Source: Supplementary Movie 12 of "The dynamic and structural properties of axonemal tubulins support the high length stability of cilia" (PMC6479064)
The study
The authors purify tubulin from the axonemes of the green alga Chlamydomonas reinhardtii and study in vitro how microtubules made from it behave, with bovine brain tubulin for comparison.

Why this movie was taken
It is a check on the tubulin preparation. After purification the axonemal tubulin was put through an additional round of polymerization and depolymerization ("cycled"). Microtubules are assembled from short, stabilized (GMPCPP) bovine brain seeds fixed to a coverslip, with GTP in solution. There are no cells. The imaging appears to be label-free interference reflection microscopy: microtubules are dark on a grey, grainy background, and how dark they look relates to how much polymer is there. Single panel. The assays were run at 28 °C, normally one frame every 5 s; the printed clock (min:s) runs from 00:00 to 15:00 over 181 frames. The length of the black scale bar is not stated, nor are the strain and tubulin concentration for this movie.

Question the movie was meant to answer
How do the length and appearance of a microtubule made from cycled axonemal tubulin change over time at each end?

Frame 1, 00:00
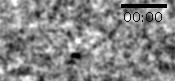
Microtubules are hollow tubes of αβ-tubulin that grow as GTP-bound dimers add to their ends, the plus end usually faster than the minus end. GTP is hydrolysed soon after a dimer joins the lattice, so a recent GTP-rich cap holds a growing end together. When the cap is lost, the GDP lattice peels apart and the end shrinks rapidly, which is catastrophe; regrowth is rescue. Here the short seed is brain tubulin locked in a stable state by the barely hydrolysed analogue GMPCPP, so it should survive catastrophes and template new growth at both ends. The dimers in solution come from Chlamydomonas axonemes, where they normally build long-lived doublets and the central pair. The movie tests whether, after an extra assembly–disassembly cycle that selects polymerization-competent tubulin, they still elongate and switch normally, and whether each end carries ordinary single tubes.

At the start, the system appears to be at or near the bare-seed stage. One short, very dark body near the middle is probably the seed, with a smaller dark patch beside it that could be polymer or surface-bound material. No continuous filament leaves either end above the grainy background, although a very short extension would be hidden. Polarity cannot yet be assigned.

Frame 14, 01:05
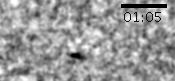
Axonemal tubulin has probably begun adding to the brain-tubulin seed, so polymer assembly appears to be getting under way. The dark body persists and becomes a longer, tapered rod. Its right end lengthens gradually over about the first 45 s, then changes little, while a fainter tip becomes clear at the left end only by about 00:55. Each extension is roughly a tenth of the scale bar, close to the resolution limit, so a slight tilt or settling of the seed could account for part of it.

The modest, staggered start fits other work in which seeded growth must overcome an initial barrier before a stable tip forms. The new tips are paler than the core, perhaps because they contain less polymer or fluctuate away from the glass. I see no catastrophe, and the ends are too similar to assign polarity. The patch beside the seed fades by about 00:45 without becoming a filament, so it was probably loosely bound material.

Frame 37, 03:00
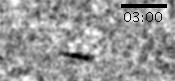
Axonemal tubulin is now clearly polymerizing from both ends of the brain seed: the filament nearly doubles to about three-quarters of the scale bar, too much for tilt or settling to explain.

The ends grow on different schedules. The right end lengthens steadily until about 02:00, then pauses or slips back slightly before a paler tip appears beyond it by 03:00. The left end barely moves until 02:00 and its pale tip almost disappears at 02:20, perhaps a brief catastrophe back to the seed, though a loss this small could be noise. It then extends quickly by 02:40 and a little more by 03:00. Because the lead alternates, polarity remains open.

The right extension has become nearly as dark as the seed, while the left stays thinner and paler. Tapered tips that fill in, or closer contact with the glass, could explain this; extra protofilaments or a second tube on the right are possible but unproven.

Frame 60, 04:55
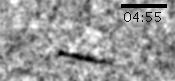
The axonemal-tubulin polymer is now growing mainly from its right end, while the left has nearly stopped. The filament reaches about 1.2 scale-bar lengths. The right end gains roughly 0.4 of a bar, almost all between 03:20 and 04:15. By 04:35 it appears to slip back about a tenth of a bar, and it is extended again by 04:55. That could be a partial loss and rescue, or just a faint tip moving in and out of contrast. The left end adds about 0.1 of a bar, nearly all by 03:45. A longer, faster burst makes the right end the better plus-end candidate, still tentatively.

The dark core still ends near the right tip's 03:00 position. Beyond it the new polymer stays thinner and paler for about a minute, with roughly half of the core's contrast toward the tip. A few protofilaments running ahead of the complete tube would look like this. In a sister movie of axonemal tubulin, a thin, pale tip persists for more than a minute and then fills in quickly, so slow filling does not argue against it here. The stretch also fades and recovers, so height above the glass probably contributes, and an overlapping second tube remains possible. The stalled left tip has darkened, perhaps by settling onto the glass.

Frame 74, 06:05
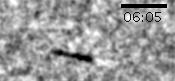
The right extension of the axonemal microtubule loses its dark contrast by 05:50, but it has more probably lifted off the glass than depolymerized. Up to 05:30 the pale extension had been filling in: the dark core reached about 0.2 bar farther along it, and the tip crept outward. The whole extension then pales together at 05:35 and is gone within another 10 to 15 s, leaving a blunt core. Loss of a GTP cap followed by peeling could be this fast; brain microtubules in the study's control movie shrink at a few micrometres per minute.

Two features point the other way. The extension faded along its length instead of only retreating from its tip, and at 06:05 a bright strip lies beyond the core where the extension had been. Empty glass should look plain grey, whereas in interference reflection a polymer held about 100 nm up can turn bright. Partial loss that left some protofilaments raised cannot be excluded.

The left end keeps growing meanwhile, by about 0.15 bar, so the ends behave independently. Since the right-hand change may not be a catastrophe, it adds nothing firm about polarity.

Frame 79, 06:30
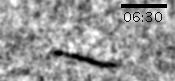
The right extension of the axonemal microtubule touches down again, so most of its polymer had survived above the glass. From 06:05 to 06:25 the dark core stays blunt while the bright strip persists beyond it. Between 06:25 and 06:30, a continuous dark filament about half a scale bar long replaces that strip along nearly the same path. That is over ten times faster than the growth burst seen earlier, so regrowth from the core is implausible. End-joining by a drifting filament is possible, but the matching path argues against it.

The landed stretch is as dark as the core where it leaves it and about a quarter paler toward the tip. Some of its earlier paleness was therefore height, while the remaining gradient could mean fewer protofilaments near the tip. It is also bent, not a straight continuation of the core.

The filament is now about 1.6 bars long. The right tip lies only about 0.1 bar beyond its 05:30 position, so little net growth occurred there while raised; the left end has barely changed.

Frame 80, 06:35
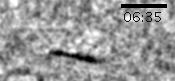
The right end of the axonemal microtubule has either swung off the glass again or begun a catastrophe; I favour the first, narrowly. Within 5 s its strongly dark stretch shortens by roughly 0.4 of a bar, or about 0.3 counting a pale tip that remains. Such a loss would be several times faster than this end's growth burst, which suits rapid peeling of GDP-tubulin after its cap is lost. But peeling should leave the remaining polymer on its old path. Instead, the right part of the filament has pivoted sideways, and the pale tip lies beside the earlier track by about a tenth of a bar. The strongly dark part also ends near the earlier contact boundary, as expected if the free end pivots there.

The two processes could coincide. Return of the full length would indicate lifting; continued absence would favour depolymerization. The left end barely changes, so this event adds nothing firm about polarity.

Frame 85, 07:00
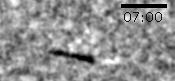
The right extension of the axonemal microtubule has most likely survived, held just above the glass rather than depolymerized. By 06:40, within 5 s of the sideways swing, a bright strip appears beyond the dark core. It persists to 07:00 with little change in outline. The strip follows roughly the path of the dark filament seen at 06:30 and ends near its tip. A grey gap separates it from the core, as expected if one polymer rises from dark contact through zero contrast to bright. Peeled polymer should leave plain background.

Thermal bending is a poor explanation. Complete microtubules are stiff, with a persistence length of millimetres (PMC7382239), and the bar is probably 3 µm, as in a sister movie with the same bar length. The extension seems to climb roughly 100 nm within about half a micrometre and hold that shape for 20 s. An intrinsically curved, incomplete tip made of some of the protofilaments would do this more easily than a full tube; a sister movie of cycled tubulin shows a lasting hooked tip.

Core plus strip span about 1.6 bars, and the right reach is unchanged. The left tip has begun to creep outward, by just under a tenth of a bar. Apparent dark length does not report polymer length here.

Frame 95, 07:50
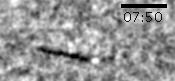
The left end of the axonemal microtubule grows steadily while the right extension stays attached but curves more sharply off the glass. The left end moves outward gradually from about 06:45, passing through a pale tip at 07:10 and reaching about 0.15 bar beyond its 07:00 position by 07:50. Its pace up to about 07:10 is no faster than the right end's earlier burst, so ordinary tubulin addition can account for it; the new stretch darkens as it fills in or settles. Right-plus polarity remains unproven.

On the right, the bright strip persists to 07:45 with the same outline. By 07:50 the dark core recedes about 0.1 bar, followed along the same line by a compact bright spot and then a fainter dark stretch. Dark–bright–dark is what interference would give along one polymer that arches up and comes back toward the glass, or climbs to the next dark fringe. Either needs a tight curve over about half a micrometre, which suits a curved, incomplete tip better than a complete tube. A single frame cannot exclude partial loss.

The core's outer part also looks thinner at 07:50, most simply because it is tilting off the glass.

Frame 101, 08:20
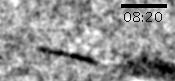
The right extension of the axonemal microtubule most likely remains intact and is bending toward and away from the glass rather than depolymerizing. The dark core's right end advances about 0.1 bar by 08:00, slips back by 08:05, then reaches roughly 0.15 bar beyond its 07:50 position at 08:20. At both advances the bright spot beyond it weakens, as expected if more of one rising tube settles into contact. A faint dark tip keeps reappearing beyond that spot until about 08:10 and is nearly lost by 08:15, so true length is uncertain and no growth rate can be read here.

The core also darkens and thickens again by 08:00–08:05, which weakens my suggestion that a second polymer had departed. The left tip stays put, so its growth has paused.

The large dark body arriving beyond the right end within 5 s at 08:20 is far too broad and sudden to be microtubule growth; it is probably a drifting aggregate or particle, and could disturb or mask the raised tip.

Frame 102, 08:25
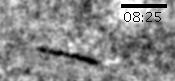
The axonemal microtubule has come through the encounter apparently intact, and its right extension still seems to be attached and held above the glass. The broad dark body is gone by 08:25, leaving only mottled background. Material that arrives and leaves within about 5 s each way was probably a drifting aggregate that never bound the surface; microtubule growth or catastrophe would not make so broad a shape.

The dark core ends almost where it did at 08:20, so its contact with the glass has held. Just beyond it, the bright strip is clearer again and about a third of a bar long, consistent with a raised tube. The strip runs flatter than the core, suggesting that the free part is bent. Core plus strip span about 1.8 bars, roughly the earlier right-hand reach plus the left end's later gain, so I see no clear loss. A faint raised tip could still be hidden. The left tip remains paused, and polarity stays open.

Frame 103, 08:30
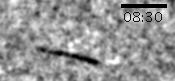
The axonemal microtubule does not visibly grow or shorten over these 5 s. Its dark, glass-bound part keeps both ends in place to within flicker, and the bright strip beyond the right end still reaches the same point. The simplest reading remains a single tube whose right extension is held above the glass, with neither end in catastrophe. The strip is slightly brighter and more compact, which could reflect a small change in height, but one frame of that is no more than noise. Its persistence alone cannot rule out a background-subtraction ghost.

The left extension looks a little paler and thinner near its tip without losing reach, so slight movement off the glass is likelier than loss of tubulin. The mottling beyond the right end has largely cleared, which supports the earlier view that the drifting material never bound the surface. Polarity stays open.

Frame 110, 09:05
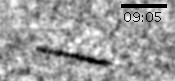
The dark part of the axonemal microtubule's right end has begun to run quickly along the raised extension that was already there. The dark edge creeps out by only about 0.05 bar up to 08:55, then jumps by more than 0.1 bar by 09:00 and a little more by 09:05, about 0.2 bar in all. That jump is some three to four times faster than this end's earlier growth burst. As the edge advances, the bright strip shortens from its near side, leaving a small fading spot at its old far limit, and the newly dark stretch follows the strip's flatter path.

Two processes would look like this. The raised polymer may simply be settling, from its anchored side outward. Or tubulin may be adding sideways along a few protofilaments that had already grown ahead, completing the tube and straightening it onto the glass. Sister movies of axonemal tubulin show such fast growth phases, with the dark front replacing a bright spot or a thin tip. The two could go together, and contrast alone does not separate them. Catastrophe followed by regrowth over bare glass is unlikely, because the strip stays until the front reaches it.

Total reach stays near 1.8 bars, so the tip itself shows no clear gain. A faint dark patch beyond the spot could be a higher tip, or just background. The left end remains paused, and polarity stays open.

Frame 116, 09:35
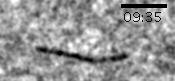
The fast advance of the axonemal microtubule's right end continues until the whole curved extension is dark, giving a visibly bent filament about 2 bars long. The dark edge moves roughly 0.35 bar between 09:05 and 09:25, near 3 µm per minute if the bar is 3 µm, then pauses. A pale, thin, upturned tip is clear beyond it by 09:25, and at 09:35 the filament is dark out to essentially that tip's position. The faint patch at 09:05 lay close to where the tip now lies, so the reach then was probably nearer 2 bars.

The front is therefore following polymer already in place. Probably a few curved protofilaments led the way and are now being completed into a tube, settling onto the glass as they straighten. Known work on brain tubulin with kinesin-5 describes curved plus-end extensions, interpreted as protofilament bundles, straightening as they join the lattice (PMC4600729). Pure settling of a complete tube is possible, but the pale upturned tip and the turn of roughly 20° within a micrometre or two are hard to get from thermal bending of so stiff a tube.

The stretch near the bend thickens at 09:30, then pales by 09:35, so height still contributes. The left end is still paused; polarity stays open.

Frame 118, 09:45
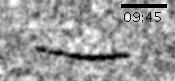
The right extension of the axonemal microtubule is relaxing against the glass: its bend, which looked like a local kink at 09:35, opens by 09:45 into a shallower, smoother arc. The bent stretch shifts sideways by about 0.05 bar while the right tip hardly changes its sideways position. That stretch cannot have been firmly stuck, so the curve belonged at least partly to the polymer itself or was held by loose contact nearer the tip.

The pale stretch fills in at 09:40 and 09:45, leaving the right half continuously dark. Away from its root it now carries about a third more contrast than when the extension briefly touched the glass at 06:30, and more than the left extension. Closer contact could explain this. So could protofilaments added since then, which would both complete the tube and straighten a curved tip. A second tube cannot be excluded.

The right end reaches only about 0.04 bar farther, which straightening or flicker could account for, so I call no growth of the tip. The left tip stays put, but a paler gap appears just behind it. With the tip still present, slight lifting is likelier than tubulin loss. Neither end shows catastrophe, and polarity stays open.

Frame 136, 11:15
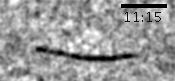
The right end of the axonemal microtubule is adding tubulin, slowly and without catastrophe, now that most of the filament lies stably against the glass. It advances in small steps that are never lost, by about 0.15 to 0.2 bar by 11:00. A pale tip then takes the total to just over 0.2 bar by 11:15. If the bar is 3 µm, that is near 0.5 µm per minute, several times slower than the front that ran along the raised extension before 09:30. Because the arc keeps its shape, straightening or further settling explains this gain poorly, although the last pale step could partly be a raised tip coming into contrast.

The end changes from blunt to tapered as it grows. In other work, growing ends can taper because some protofilaments run ahead of others, but slight lifting would look similar here.

The left tip stays put while the gap behind it fills and fades, so its pause continues. This modestly favours right-plus polarity. The arc's persistence suggests surface contacts are holding it.

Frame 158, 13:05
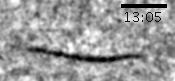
The left end of the axonemal microtubule has come out of its long pause and now does most of the growing, without catastrophe. After holding still to 11:35, it shows a pale tip about 0.1 bar further out by 12:00. It then stalls to about 12:35 and gains roughly another 0.1 bar by 12:45, which it keeps to 13:05 within flicker.

The right end nearly pauses instead. Its pale tip reaches only about 0.05 bar farther over the whole interval, and although it looks darker at 12:15 it is a thin, pale taper again by 12:25 and remains one to 13:05. The stretch behind the taper darkens by about a third. Protofilaments filling in behind a leading few would explain this, as would closer contact with the glass.

The filament now spans about 2.5 bars. Because the left end gained more than the right, the modest support for right-plus polarity drawn at 11:15 no longer holds.

The left stretch has become more continuous, probably through closer surface contact. The newest polymer at both ends looks thinner than the middle, but height or extra polymer in the middle could account for that. The persisting arc suggests its surface contacts hold.

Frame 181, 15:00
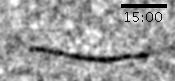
By the end of the movie the axonemal microtubule is still growing slowly, and only at its right end. That end adds about 0.15 to 0.2 bar in steps: a little by 13:25, almost nothing until about 13:50, then most of the gain by 14:45. The left end shows a pale tip at 13:45 that is gone by 14:00, then holds slightly short of its 13:05 position. The difference is near flicker level and could be slight lifting or minor subunit loss, so part of the left gain I reported at 13:05 may not have been stable growth.

The right end loses its thin taper by about 14:05, when the tip becomes dark, and it is unusually dark and broad by 15:00. Protofilaments filling in behind the leaders would turn a taper blunt; the extra breadth could mean extra or curled protofilaments or a short second tube, as could firmer contact with the glass. A faint line beyond it may be raised polymer or only background.

The filament spans about 2.6 bars, with no confirmed catastrophe in 15 minutes. Cycled axonemal tubulin therefore remains assembly-competent and, in this one filament, elongates slowly with pauses. Polarity stays unresolved.

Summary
Axonemal tubulin from solution added to both ends of a stable brain-tubulin seed and stayed assembled for 15 minutes. The seed, about 0.3 bar long at 00:00, began extending by 01:05. The filament spanned about 2.6 bars at 15:00, an average of roughly 0.16 bar per minute, with the ends growing and pausing independently. If the bar is 3 µm, as labelled in a sister movie with the same bar length, that is near 0.5 µm per minute. Small losses near 02:20, 04:35 and 14:00 could be brief shrinkage or flicker.

The right end first extended as a thin, pale tip beyond the darker core. From about 05:35 this extension lost its dark contrast and usually showed as a bright strip. It touched down within 5 s at 06:30 and rose again at 06:35. A raised polymer explains this better than catastrophe and rescue, and its steady, sharp rise suggests a curved, incomplete tip more than a bending full tube. Between 08:55 and 09:35 the dark front ran quickly along this extension, then the filament relaxed into a shallow arc. The particle passing at 08:20 left it apparently intact. After 09:45 slow, stepwise growth became readable, first at the right end, then mainly at the left to about 12:45, then at the right again.

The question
The movie answers partly. Measured from the seed (00:00 versus 15:00), the right end gained about 1.5 bars and the left about 0.9, both intermittently and without a confirmed catastrophe. The right is therefore the likelier plus end, but the lack of a polarity marker leaves this unproven. The right end's main event is the fast phase: its front moved at up to about 3 µm per minute, against about 0.5 µm per minute from 09:45 to 11:15. The study describes this movie as a fast growth phase, and its sister movies show fronts running along protofilaments already in place. Here that reading is probable, but settling onto the glass contributes and contrast cannot separate the two. The left end mostly extended as a pale tip that later darkened. Catastrophe frequency and the effect of cycling cannot be judged from one filament without an uncycled control.

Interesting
First, the raised extension holds its shape for tens of seconds (06:40–07:45), shows a tight dark–bright–dark pattern at 07:50 and a pale, upturned tip at 09:25. Curved protofilaments leading an unfinished tube would do this; I am moderately confident. Its absence at 00:00 argues against a fixed background-subtraction ghost. Raw images, with simultaneous TIRF of sparsely labelled tubulin, would separate lifting from new polymer.

Second, most of the extension has about a third more contrast after 09:45 than when it touched the glass at 06:30, and the arc formed then persists to 15:00. Added protofilaments could complete and straighten the tip, but closer contact would also darken it, and only one early frame is available. Confidence is low to moderate. Contrast calibrated against single brain microtubules would help.

Third, the right tip tapers from about 11:05, stays a mostly thin taper to 13:05, and is dark by about 14:05 and broad by 15:00. Protofilaments filling in behind a few leaders would explain this, with extra protofilaments or a second tube as alternatives; so could height, so confidence is low. Electron microscopy of the same ends could decide.

